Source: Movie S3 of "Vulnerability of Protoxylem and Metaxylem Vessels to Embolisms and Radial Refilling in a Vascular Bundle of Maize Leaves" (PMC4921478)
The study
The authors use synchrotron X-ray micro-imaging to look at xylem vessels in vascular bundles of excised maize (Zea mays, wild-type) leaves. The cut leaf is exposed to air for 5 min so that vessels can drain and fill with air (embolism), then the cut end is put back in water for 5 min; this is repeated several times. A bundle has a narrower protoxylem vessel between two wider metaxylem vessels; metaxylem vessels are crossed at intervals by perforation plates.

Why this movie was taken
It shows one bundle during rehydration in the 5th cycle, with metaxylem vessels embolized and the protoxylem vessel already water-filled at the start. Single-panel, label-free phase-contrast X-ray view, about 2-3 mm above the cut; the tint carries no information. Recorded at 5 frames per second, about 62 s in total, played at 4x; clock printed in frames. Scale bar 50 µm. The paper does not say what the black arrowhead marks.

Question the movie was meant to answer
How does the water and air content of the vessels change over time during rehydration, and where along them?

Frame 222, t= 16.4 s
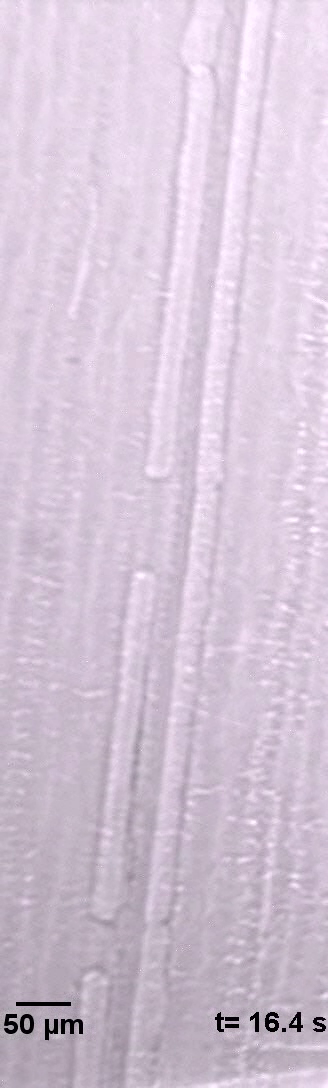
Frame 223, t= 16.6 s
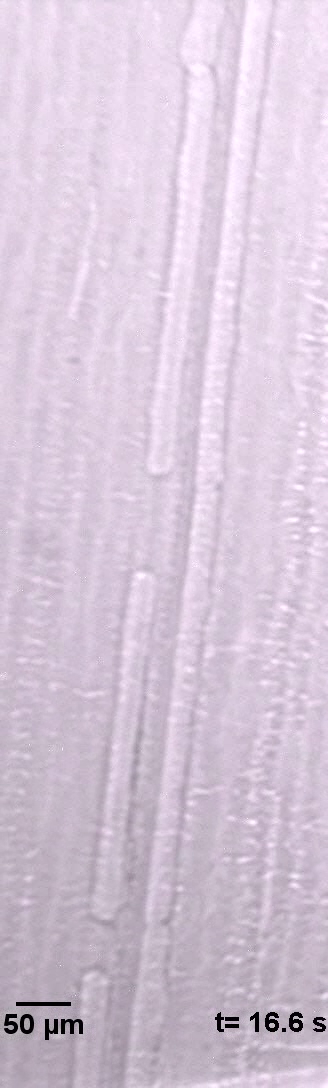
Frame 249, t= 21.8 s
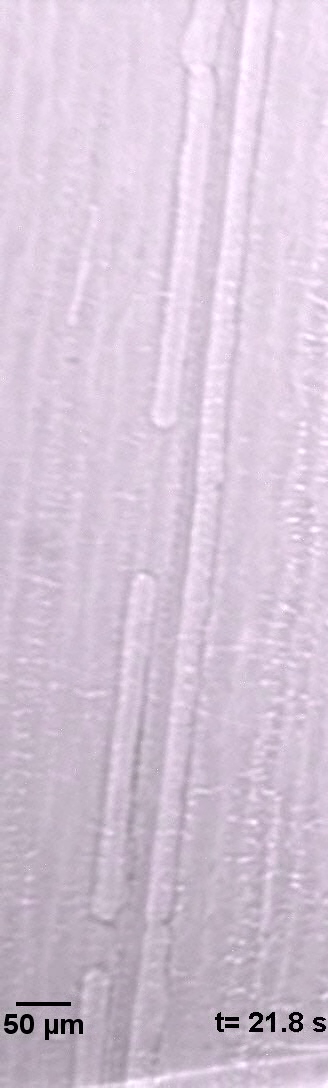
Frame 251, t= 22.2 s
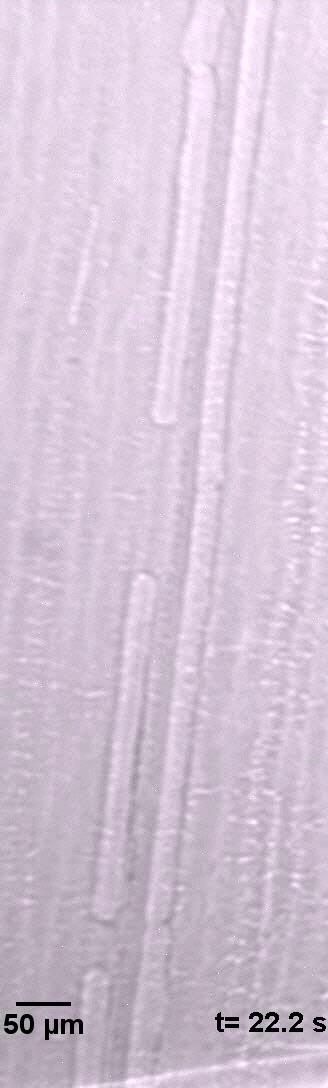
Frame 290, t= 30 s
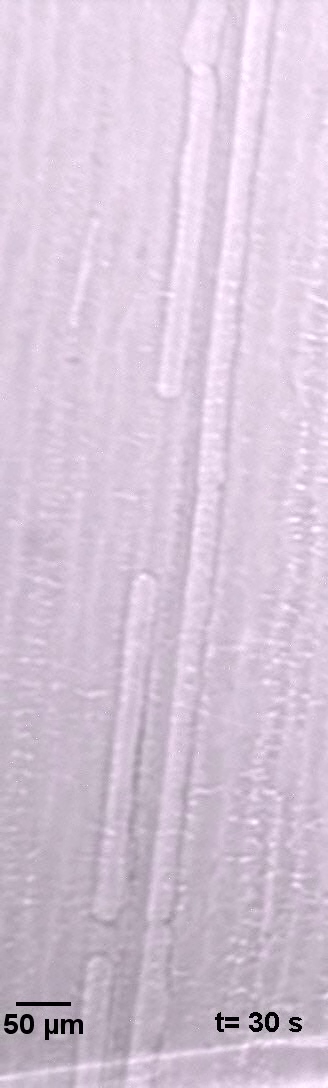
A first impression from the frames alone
Plug growth does not scale with plug length, suggesting a local inlet or an outlet-limited process. Seen (from the notes' measurements): the plug lengthens from about 90 to about 375 µm between 16.4 and 60.8 s, averaging 6-7 µm/s. Interval averages stay between roughly 3 and 9 µm/s although wetted length grows about fourfold. Inference: uniform entry along the whole wetted side wall under constant drive should make growth accelerate roughly in proportion to length. The lack of such acceleration favours a few fixed inlets near the birth site, or a limit set by gas leaving past the upper plate or by wall wetting. Speeds after about 41 s are approximate because recording may be skipped.

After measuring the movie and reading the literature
Water plug grows unevenly, not faster when longer
An isolated water plug refilling an air-blocked maize leaf vessel lengthens about fourfold in fits and starts rather than steadily speeding up; this fits water entering at a fixed spot but does not prove it, and the paper already plots the curve.

The tests that would identify an inlet (tracer, pit map, pressure, original timestamps) cannot be run here, so the mechanism stays untested. What can be tested is the shape of growth.

The plug appears in the air-filled left metaxylem vessel at about 12 s, spreads both ways, then advances at its upper end only. Length goes from 86 µm at 16.4 s to 370 µm at 60.8 s, mean 6.4 µm/s, matching the first reader. Speeds vary more than stated: about 12 µm/s at 17 s, 1.5 near 29 s, then a restart at 33 s and 3-12 µm/s afterwards. In this one plug (1 of 1) speed shows no net rise with length (Spearman -0.18).

Several results limit that. In the window named in the finding a proportional law fits slightly better than a constant one (9.0 vs 10.1 µm). A block bootstrap, which allows for correlated neighbours, gives intervals that include proportional growth in all three windows on the printed clock. Constant growth does fit better over the whole plug and after 33 s.

The clock is frame count. Late steps recur every eight frames and the other metaxylem vessel peaks at the same phase; two vessels in Movie S1 jump together (r = 0.73). Skipped frames are the likeliest cause (inference). A correction, itself biased towards slower late growth, makes constant growth clearly better from 16.4 s (7.4 vs 12.9 µm).

Other movies: the protoxylem plug in Movie S2 slows and stops near 165 µm (read by eye), so it too does not speed up. Movie S1 is undecided (exponent 0.44). That is 2 of 3 plugs without acceleration, in two vessel types, and I claim no wider group.

Interpretation: uniform entry under a constant drive is disfavoured. But stall and restart at nearly fixed length show that drive or resistance changes, so length-scaling is a weak test. A fixed inlet with varying supply is preferred (about 45%); distributed entry with varying drive is a serious rival (about 30%). Gas sealed at the visible plate is disfavoured, slow leakage not excluded.

The source paper plots this curve in Fig. 5C, and its Discussion already sets large-scale radial flow against "specific dedicated pathways" near perforation plates. Only the speed-length test and the timing rhythm are additional; searches of open titles and abstracts found no such test. Real, mostly in the paper, mechanism unresolved.

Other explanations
1. Distributed entry with a drive that weakens and recovers (about 30%). For: 4.5-fold speed change at nearly fixed length; proportional fit slightly better in the claimed window on the printed clock; block intervals include 1. Against: after 33 s length doubles with no net rise in speed, and timing correction makes proportional growth worse, so the drive would have to fall in near compensation.
2. Wall wetting or pinning at the moving meniscus (about 15%). For: slow and fast episodes; Movie S2's lower end stops dead. Against: many late jumps share an 8-frame rhythm with other fronts and look like timing gaps; the 17 s burst and 33 s restart do not.
3. Gas leaving past the upper plate (about 10%). If sealed at the visible plate (y about 65), the gas column would have shortened about fourfold and braked growth; no such late braking on the printed clock. The timing-corrected late exponent is negative (-0.75), so some braking, and slow leakage, is not excluded.
4. Axial supply from W1: W1 peaks near 40 µm while W2 gains over 350 µm (Fig. 5C): too small.
5. Pure drift or timing artefact: rejected for the lack of acceleration; skipped time would overstate late speed.

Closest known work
PMC4921478 (source, opened; nearest): same plug, same curve plotted, local influx inferred from position. Left as new: only the explicit speed-length test and the timing rhythm.
PMC6331423 (passages opened): stop-and-acceleration of a meniscus at a porous mesh in an artificial channel; shares stop-start motion, differs because flow is axial and imposed.
PMC3633935 (review, passages opened): droplets arise on vessel walls next to parenchyma and grow until grapevine vessels fill; shares wall sources, differs in species and time (about 30 min per scan); no plug-length scaling in the passages read.
PMC4861012, PMC4263702: search abstracts only; embolism in intact maize, and gold nanoparticles as refilling tracer.

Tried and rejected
Constant, proportional, square-root and mixed laws: none describes the whole record. Jump coincidence at zero lag: W2 vs other metaxylem r = 0.46; W2 vs the rising bright line r = 0.29, which is not distinct from its lag controls; two vessels in Movie S1 r = 0.73. Still-tissue differences did not flag single skips; slightly higher at phases 0 and 4. Rhythm: periods 4, 8 and 16 p < 0.001, but period 12 also p = 0.003, as expected of multiples of 4. Shared pressure pulses instead of skipped frames not excluded. The time correction is conditional: it stretches only fast frames, so it is biased towards slower late growth. Automatic threshold tracking of the Movie S2 plug failed because darkness is graded along it, so its ends were read from the kymograph and frames.

